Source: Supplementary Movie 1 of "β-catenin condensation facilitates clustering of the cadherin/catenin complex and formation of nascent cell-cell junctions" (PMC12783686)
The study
The authors ask whether β-catenin, a core component of cadherin-based cell-cell junctions with disordered N- and C-terminal ends, can form condensates together with its partners E-cadherin and α-catenin, and whether this matters for how the complex is organised in cells. They use purified proteins in vitro and cultured cells.

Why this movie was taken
It belongs to the in vitro droplet assay; there are no cells in it. Three recombinant proteins made in E. coli were premixed at 1 µM: wild-type β-catenin tagged with mEGFP (green), α-catenin tagged with mCherry (magenta) and the cytosolic tail of E-cadherin tagged with mTagBFP2 (cyan). The crowding agent PEG-8000 (10%) was then added and the drop imaged on a spinning disk confocal microscope. Single merged panel; where all three colours are strong, the overlay looks white. Images were taken every 3.16 s; the printed clock (minutes:seconds) runs from 00:00 to 01:15. Scale bar 1 µm.

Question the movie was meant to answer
How do droplets in this three-protein mixture behave over time, and where is each labelled protein?

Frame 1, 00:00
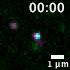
This is the core of the adherens junction rebuilt in solution, without membrane, actin or cells. In cells, the E-cadherin tail, disordered on its own, lies along β-catenin's armadillo repeats, while α-catenin binds near β-catenin's N-terminal end and links the complex to actin. β-catenin is therefore the bridge, and its flexible ends could also make weak, multivalent contacts. PEG crowds the proteins and favours such contacts, so the experiment asks whether the trio condenses together and whether the resulting bodies behave like liquid, meeting, fusing and rounding up.

At the first time point some protein has already condensed into a few small bodies, while most of the surrounding solution is dim, as expected for a dilute phase. The brightest body, roughly 0.4-0.6 µm across, holds all three proteins, with α-catenin displaced toward one side and E-cadherin tail toward the other. A fainter, separate body about 2 µm away carries α-catenin and less β-catenin, but no E-cadherin tail above noise, so the three proteins may not condense in fixed proportion. Its tail signal could also lie below the display's floor. Weak, separate α-catenin and β-catenin patches lie just beside the bright body; they could be one moving droplet if the channels were taken in turn. One frame cannot yet distinguish liquid droplets from solid aggregates.

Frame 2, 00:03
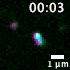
A second small condensate has come up against the bright one, but the two are not yet one body. The separate α-catenin and β-catenin patches beside the bright body are gone, and a second lobe lies on that side, making a lopsided shape about 1.1 µm long. The α-catenin signal has two peaks about 0.5 µm apart with a shallow dip between, while E-cadherin tail and β-catenin run together. Simple diffusion could bring sub-micrometre neighbours together within 3 s. The parts may be touching or only blurred together; a liquid pair that had begun to fuse should round up next.

The new lobe carries all three proteins, so the earlier split patches may have been one moving droplet caught at different positions in successive channels. Its α-catenin is about twice as strong as in those patches, so the droplet is probably also moving into the focal plane. Both parts show α-catenin toward the same side, which fits motion or a channel offset better than internal layers.

The α-catenin-weighted body farther away has barely moved, perhaps because it rests on the glass, and takes no part in the encounter.

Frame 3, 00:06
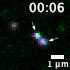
The two condensates have met but not merged: they now stand apart as two bodies, each marked by an arrow, with α-catenin centres about 0.65 µm apart and a clear dip between them. The lopsided shape at 00:03 was therefore probably two droplets side by side, not the start of fusion. The mobile droplet has shifted around its neighbour, as a diffusing body would, while the steady one has stayed put. The mobile droplet has brightened again and now matches its neighbour in α-catenin, about three times its level at 00:00, probably because it has come into the focal plane. A thin layer of solution or a small height difference may still keep the surfaces apart; if they do touch, slow coalescence would mean a viscous or partly gelled interior.

The mobile droplet shows as much α-catenin and E-cadherin tail as the steady one but only about half the β-catenin. Some of this could come from focus and motion between channel exposures, so it need not mean a different composition. α-Catenin is displaced toward the same side in both droplets and in the distant body, strengthening the case for a channel offset over internal layering.

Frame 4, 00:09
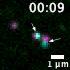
The two droplets still have not fused, and the mobile one keeps jostling beside its steady neighbour, with α-catenin centres now about 0.75 µm apart. Within the mobile droplet, α-catenin now lies about 0.4 µm from the E-cadherin tail, with β-catenin spread between the two, whereas at 00:06 α-catenin and E-cadherin tail largely overlapped. The likeliest reading is one droplet caught at different positions in successive channels: a sub-micrometre body in PEG can plausibly diffuse that far in about a second. Real demixing of α-catenin, or a third small droplet, cannot be excluded from this frame.

β-Catenin in the mobile droplet is now about as strong as in its neighbour, so its lower signal at 00:06 was probably not a lack of the bridging protein. The steady droplet and the distant body keep almost the same place and α-catenin offset, but the offset in the mobile droplet has changed direction. A constant channel shift alone therefore cannot explain all three; motion must add to it in the mobile droplet.

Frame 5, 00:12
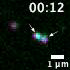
The mobile droplet has moved a little closer to its steady neighbour again, and signal now runs continuously between them in a body about 1.2 µm long. The E-cadherin tail and β-catenin lobes lie nearer together than at 00:09, roughly 0.45-0.6 µm apart, but α-catenin still shows two peaks about 0.7 µm apart with a clear dip. They may be in contact, but they have not merged. The pair looked joined at 00:03 too and then stood apart, so this could be another brief encounter. Fusion would need the lobes to come together and round up.

Within the mobile droplet, the E-cadherin tail now overlaps much of the α-catenin, and β-catenin lies toward the opposite side. The order has reversed since 00:09, when α-catenin was on the side that β-catenin now occupies. Proteins in stable internal layers would be unlikely to swap sides this way unless the whole droplet turned, so motion between channel exposures remains the simpler explanation, and the case for demixing is weaker. The steady and distant bodies keep their places and α-catenin offsets.

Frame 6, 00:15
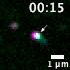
The two droplets have probably begun to fuse. The mobile droplet no longer forms a distinct second lobe, and α-catenin now makes one bright peak at the steady droplet. The pair's total α-catenin signal is within about a fifth of its value at 00:12, so that peak holds roughly what the two lobes held before: α-catenin has moved with the droplet and has not been drawn selectively from solution. The distant body did not brighten. A single arrow now marks the pair.

A faint tail remains where the mobile droplet lay, with β-catenin nearer the core and E-cadherin tail farther out. If the channels were taken in turn, with α-catenin last, the tail could be the incoming droplet caught just before it merged. Coalescence within one 3 s interval would suit a liquid interior, but the α-catenin peak has not moved toward the newcomer, so one droplet may simply have slid above or below the other. If they have fused, the tail should vanish and the body stay single and bright.

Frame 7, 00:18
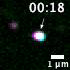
The two droplets have most likely coalesced into one. The tail left by the mobile droplet has vanished, and the combined body is larger and brighter, with a compact core about 0.75 µm across. Its centre has shifted roughly 0.2 µm toward the side the mobile droplet came from, as expected if that droplet's material was added. Its α-catenin signal is at least 1.6 times the pair's total at 00:12 and 00:15, more than joining the two visible parts would give. The mobile droplet was therefore probably larger than it looked, partly out of focus until it merged, though a third droplet arriving from above or below cannot be excluded. The distant body did not brighten.

Surface tension would drive such merging, because one body exposes less surface than two. Losing both lobes within one or two 3 s intervals suits a liquid interior better than a rigid aggregate, but a droplet sitting above the other could look similar, so the body must stay single.

α-Catenin and β-catenin overlap in the core. E-cadherin tail shows only along the side opposite the α-catenin edge, because the saturated core hides whether it is present there. Both edges keep the earlier offset direction, so a channel offset probably contributes.

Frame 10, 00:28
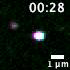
The merged droplet has held together as a single body for about 10 s, which makes coalescence the best reading. The close approach at 00:03 came apart by the next image, whereas now no second lobe reappears and the droplet barely moves. A mobile droplet merely lying above or below its neighbour would probably have wandered out again by now.

α-Catenin and β-catenin still share the core and E-cadherin tail still marks the edge opposite α-catenin, so none of the three has been visibly lost after fusion, though saturation hides the tail's level inside. The α-catenin edge stays on the same side; in this nearly stationary droplet that fits a channel offset better than internal layers, which fusion would probably have disturbed.

The droplet does not visibly grow and the distant body does not visibly shrink, so neither uptake from solution nor transfer between droplets is detectable over these seconds. Persistence alone does not show that molecules move freely inside; photobleaching recovery would test that.

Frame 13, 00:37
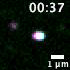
The fused droplet has settled: through 00:37, about 19 s after the tail vanished, it stays one body of the same size in the same place, with α-catenin and β-catenin sharing its core and E-cadherin tail still at one edge. This strengthens the case for coalescence. The droplet hardly moves, so it is probably resting on the glass. Its outline stays about 1.3 times longer than wide and is not relaxing. The elongation appears within the α-catenin signal by itself, so the channel offset does not fully explain it. Wetting of the glass or a slow-flowing interior could hold such a shape, but at this size blur and image compression could also distort it, so full rounding is not shown.

The distant body also persists without visible shrinkage. Material should in principle pass slowly from smaller to larger droplets through the solution, but any such ripening is too slow to detect here. A very faint β-catenin patch on the fused droplet's other side hovers near background; it may be a tiny or out-of-focus condensate, but its flicker does not show new condensation.

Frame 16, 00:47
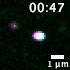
The fused droplet stays at rest: through 00:47, about 29 s after the tail vanished, it remains one body in the same place and about the same size, with no lobe splitting off. With no second droplet in contact, surface tension has no further merging to drive, and α-catenin and β-catenin still overlap in its middle.

The overlapping core looks a little narrower here, but only within ordinary frame-to-frame variation. α-Catenin brightness and the combined β-catenin and E-cadherin tail brightness are steady to within a few percent, so there is no sign of proteins sorting into layers or of marked bleaching, and the direction of the offset is unchanged.

The distant body flickers but does not steadily shrink, so ripening remains undetectable. The very faint β-catenin patch on the fused droplet's other side keeps reappearing near the same spot, which makes a tiny or out-of-focus condensate somewhat more likely than noise, though it does not grow.

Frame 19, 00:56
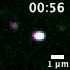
The fused droplet does not visibly change: through 00:56, about 38 s after the tail vanished, it is still one body of the same size in the same place. The core shared by α-catenin and β-catenin looks as wide as before, and E-cadherin tail still shows at the edge opposite α-catenin.

The distant body persists too, with α-catenin again displaced in the same direction as in the fused droplet. Two separate resting bodies sharing one offset fits channel misregistration better than internal layering.

The faint β-catenin patch on the fused droplet's other side stays near one spot throughout, so it is probably a real, tiny or out-of-focus condensate. Its partners could be present but too dim to detect, so it does not show β-catenin condensing alone.

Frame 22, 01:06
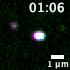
The fused droplet remains stable through 01:06, about 48 s after the tail vanished: it is one body of the same size in the same place, and α-catenin and β-catenin still share its core. The distant body, about 2 µm away, and the faint β-catenin patch flicker but also persist in place.

What now limits further fusion is probably a lack of encounters, not an inability to merge. A free droplet this small would be expected to wander a micrometre or more in this time, even in viscous PEG solution, whereas this one has moved only about 0.02 µm, so these bodies are probably held on the glass. The earlier fusion needed a mobile partner, and none has arrived since.

Much of the core is at display saturation, so the steady appearance rules out large losses of protein but not modest gains or losses, and it hides how much E-cadherin tail the core contains. Molecules could still be exchanging with the solution at equal rates in and out.

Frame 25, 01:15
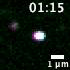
The fused droplet ends the movie unchanged: at 01:15, about 57 s after the tail vanished, it is still one body of the same size in the same place. The outcome of the merger has therefore lasted far longer than the merger took, as expected once two liquid droplets have joined and no new mobile partner arrives.

α-Catenin and β-catenin still share the core, E-cadherin tail remains visible at the edge opposite α-catenin, and α-catenin keeps its fixed offset. The movie therefore supports joint condensation of the trio, though saturation hides the tail's level in the core, and it gives no good evidence for internal layers. The distant body persists with flicker alone and still shows no E-cadherin tail above noise. The faint β-catenin patch is dim here, but no dimmer than in several earlier frames, so its identity as a small resting condensate still holds.

The case for liquid behaviour rests on one fusion near the resolution limit, in 10% PEG. The movie cannot show which β-catenin regions drive condensation, or whether it occurs at cell junctions.

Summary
At adherens junctions, β-catenin bridges the E-cadherin tail and α-catenin; here the three meet in solution, without membrane or actin. PEG crowding favours weak contacts among them, and by 00:00 some protein had already condensed into sub-micrometre bodies surrounded by dim solution. A mobile droplet jostled beside a steady one and grew about threefold brighter in α-catenin by 00:06, probably as it came into focus. The pair looked joined at 00:03, though α-catenin still showed two peaks, stood clearly apart at 00:06 and 00:09, and touched or nearly touched at 00:12. At 00:15 the mobile droplet's separate lobe was lost, leaving a faint tail. By 00:18 one larger body remained, with at least 1.6 times the α-catenin signal of the visible pair. Surface tension probably drove this merger, since one body exposes less surface than two. The merged droplet then kept its place and size until 01:15, probably held on the glass with no new mobile partner. A fainter, distant body of α-catenin and some β-catenin persisted without joining or clearly shrinking.

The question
The movie answers partly. Droplets meet, separate and then most likely coalesce: two bodies at 00:09 become one by 00:18, and that body persists through 00:47 to 01:15. This supports liquid-like behaviour, but it is one event near the resolution limit. The fused body stays about 1.3 times longer than wide, so full rounding is not shown. The study's second fusion movie shows two droplets merging into a rounder body.

All three proteins are seen in both droplets before fusion. Afterwards α-catenin and β-catenin share the core, while E-cadherin tail is readable only at one edge, because the core is saturated and α-catenin with β-catenin alone would look the same there. The steady α-catenin offset probably reflects channel misregistration, since resting bodies share it, while the changing offsets in the mobile droplet probably reflect motion between exposures. Internal layers are neither shown nor strictly excluded.

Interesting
First, the droplets came close at least twice before merging. A film of solution, surface charge or a height difference may have delayed fusion, or they may never have touched before 00:15. A height difference is favoured by the mobile droplet's early brightening and by the jump in α-catenin signal at 00:18, which suggest it was partly out of focus. Confidence is moderate for the delay and low for its cause. Fast three-dimensional imaging of many encounters would test this.

Second, droplets may differ in composition. The distant body shows α-catenin and β-catenin but no E-cadherin tail above noise throughout, although the same comparison detects the tail readily in the two central droplets. Binding partners might therefore enter in variable ratios. Confidence is low to moderate, because a display cut-off could hide weak tail signal. Calibrated imaging of many droplets, with tags swapped, would test it.

Third, the fused droplet stays put and slightly elongated while showing no obvious growth or loss. It may adhere to the glass and exchange protein in balance, or its interior may have become less mobile. Confidence is moderate for adhesion and low for exchange. Passivated glass would test adhesion; photobleaching each protein would test exchange.

